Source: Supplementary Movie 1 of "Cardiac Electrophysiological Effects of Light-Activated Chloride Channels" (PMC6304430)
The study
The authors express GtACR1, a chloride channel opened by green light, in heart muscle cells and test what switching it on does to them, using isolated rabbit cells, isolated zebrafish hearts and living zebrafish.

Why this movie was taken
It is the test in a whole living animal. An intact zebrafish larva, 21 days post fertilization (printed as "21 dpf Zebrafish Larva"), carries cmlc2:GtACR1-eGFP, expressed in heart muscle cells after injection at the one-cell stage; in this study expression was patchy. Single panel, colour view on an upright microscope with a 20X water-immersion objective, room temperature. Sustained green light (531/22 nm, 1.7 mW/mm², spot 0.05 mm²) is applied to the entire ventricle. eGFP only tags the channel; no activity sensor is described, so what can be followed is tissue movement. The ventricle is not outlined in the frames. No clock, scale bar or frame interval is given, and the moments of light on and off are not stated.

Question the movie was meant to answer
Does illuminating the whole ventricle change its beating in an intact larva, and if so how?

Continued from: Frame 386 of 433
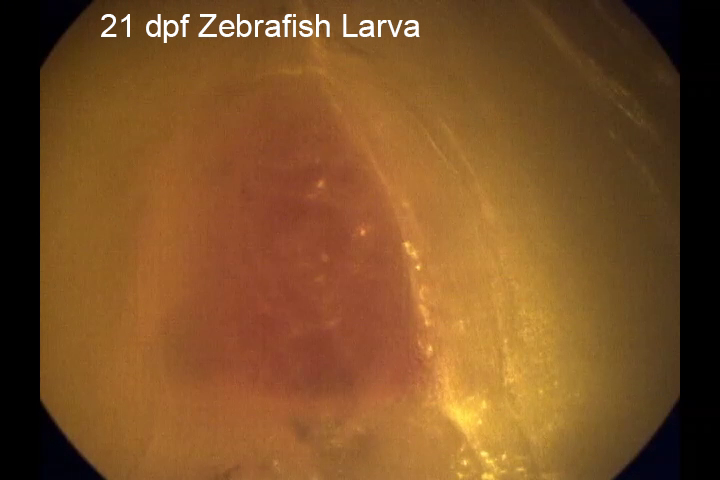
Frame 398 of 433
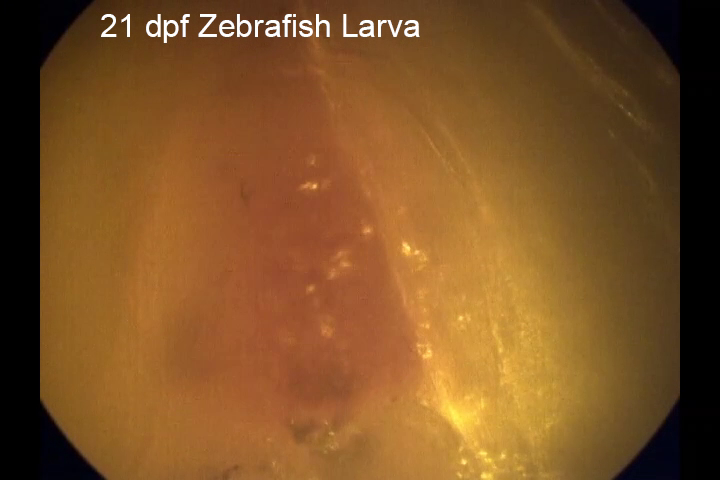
The heart beats again within about four frames of the annotation's disappearance, ahead of the slow rhythm, and the ventricle follows. The broad-end corner clears between frames 388 and 391, leaving a rounded edge while the tip stays full, as expected if the atrium empties into a relaxed ventricle. From about 394 the broad centre and tip pale, the body wall draws inward, and by 398 blood strongly darkens the tissue beyond the tip.

That onward passage supports a ventricle reaching the tip and ejecting into a bulbus or outflow beyond it.

This atrial beat comes about 28 frames after the one at 362, against 37 to 38 under light and about 14 at baseline. It also conducts when alternation predicted failure: the ventricle contracts about 26 frames after its previous contraction began, against roughly 75 under light. GtACR1 closure probably released both pacing and conduction. At about 34 ms per frame the atrial beat starts within roughly 0.15 s, which seems fast for vagal tone to fade, but one early beat could be coincidence.

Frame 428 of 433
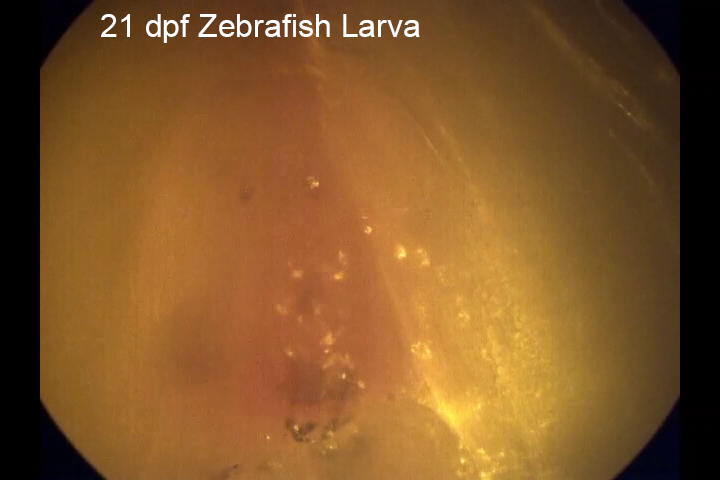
The heart has returned to a sustained rhythm at about its pre-light rate, with every atrial contraction followed by an ejection. The atrial corner empties near frames 404 and 419, after the recovery beat at 390, and the broad centre pales and bares its pigment near 409 and 424 as the ventricle contracts. Each time the tissue beyond the tip darkens while the tip drains. Intervals of 13 to 16 frames agree with the 14-frame baseline, so the early beat I thought might be coincidence was the start of recovery, and atrioventricular conduction is again one to one.

The heart is also paler and narrower at 428 than at 398, and the body wall has moved further inward, suggesting that frequent ejection is clearing blood that accumulated during the pauses.

With GtACR1 presumably closed, cells probably repolarize fully between beats, restoring sodium-channel availability and normal pacing and conduction. Prompt recovery supports reversible, light-dependent arrest and slowing without lasting contractile damage. It makes a slowly fading vagal reflex less likely, but a non-expressing control is needed to attribute the whole effect to GtACR1.

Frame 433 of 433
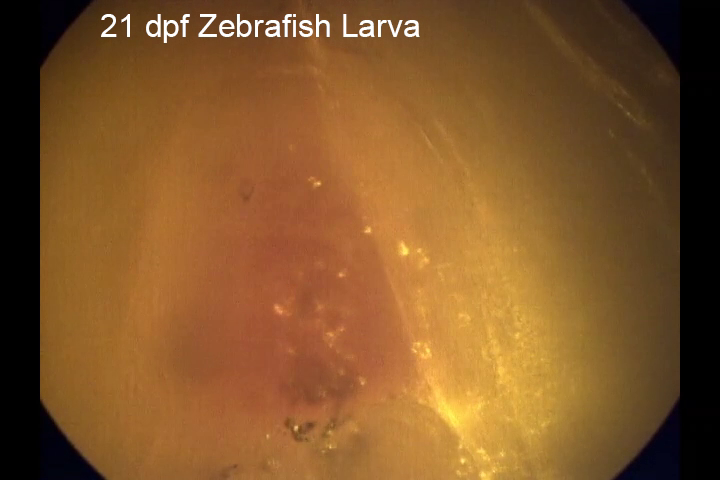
The ventricle relaxes and begins to refill after its last ejection, and the movie ends in this normal diastole. Blood returns to the broad end by about frame 429 and then spreads into the middle of the heart by 433, while the tip itself is still pale. The tissue beyond the tip clears as the outflow passes its blood on, and the specks are still shifting slightly. The corner beside the body wall stays filled, so the next atrial emptying has not begun. Calcium removal probably lets the muscle relax, with wall recoil and venous pressure drawing blood in. This early filling is brief, as it was under light, so the illumination did not obviously impair relaxation.

Sustained light thus coincided with three changes: relaxed ventricular arrest, a slowed atrium, and then ejection after only every second full atrial contraction, followed by prompt one-to-one recovery. Recovery rests on three atrial emptyings. GtACR1-driven depolarization that inactivates sodium channels is a plausible cause of the failed ventricular responses, but the slowed atrium suggests that effects also reached pacemaker or atrial tissue, or acted through a reflex.

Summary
The larval heart moves blood by sequential excitation: pacemaker impulses cross the atrium, then trigger calcium release and contraction in the ventricle. Haemoglobin made the filling visible, although chamber identities are inferred: a corner at the broad end behaves as atrium, the body reaching to the tip as ventricle, and tissue beyond the tip as outflow. Before light (frames 6 to 92) atrium and ventricle beat together about every 14 frames, apart from one skipped beat near frame 52. The light annotation spans frames 93 to 385; if that is the stated 10 s in real time, baseline was about 125 beats per minute. Under light the atrium was silent until frame 137, about 1.5 s, then emptied fully every 37 to 38 frames (about 47 per minute). The ventricle stayed relaxed and filled until about 217, about 4.2 s, and then ejected after alternate full atrial contractions only, near 217, 291 and 367 (about 23 per minute). After the annotation vanished at 386, the atrium emptied at 390, the ventricle ejected from about 394, and a rhythm of about 14 frames resumed one to one. Open GtACR1 probably holds expressing cells depolarized, inactivating sodium channels; closure lets them repolarize.

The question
Yes: illumination coincided with diastolic ventricular arrest, slowing of the atrium, and then a pattern of 2:1 atrioventricular block, with prompt recovery. Atrial emptyings at 137 and 174 without ejection show that the ventricle failed to follow the atrium; those at 212, 287 and 362 were followed by ejection and those at 250 and 324 were not. Arrest was therefore incomplete over the whole light period. The baseline contained one pause of about 27 frames, so small irregularities should not be over-read, but more than 130 frames without ejection is far outside it. Onset and offset rest on the annotation, and this is one animal with one light period. With no voltage signal or non-expressing control shown, depolarization block by GtACR1 is an inference; a reflex or other light effect remains possible.

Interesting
The atrium kept contracting while the ventricle stood still, and later only alternate full contractions conducted. I am confident of the alternation, less sure where it fails. Ventricle-targeted light may block the ventricular muscle or the atrioventricular canal; in younger zebrafish embryos another light-gated inhibitor caused atrioventricular block when the canal was lit (PMC8733579). Voltage imaging with expression mapping, and a small light spot moved across the canal and ventricle, could test this.

The atrium itself slowed to a strikingly regular interval, and from the first ventricular beat onward smaller corner clearings appeared about 14 to 15 frames after full ones (near 228, 265, 302 and 340). They may be weak extra atrial beats at the old baseline interval, or passive movement of blood; I am confident only of the one at 340. Stray light on atrial or pacemaker cells, or vagal slowing, could explain the slow rate. Electrocardiography, chamber-restricted light, atropine and non-expressing siblings would separate these.

Blood accumulated during the pause and pushed the body wall outward, and each ejection let it move back. The first beat after light-off sent the most visible blood beyond the tip. Longer filling may strengthen an ejection by stretch, with relaxation itself spared. I am fairly confident of the congestion and unsure of the stronger ejection. High-speed imaging of ventricular volume and calcium, compared with pacing at matched intervals, could test it.

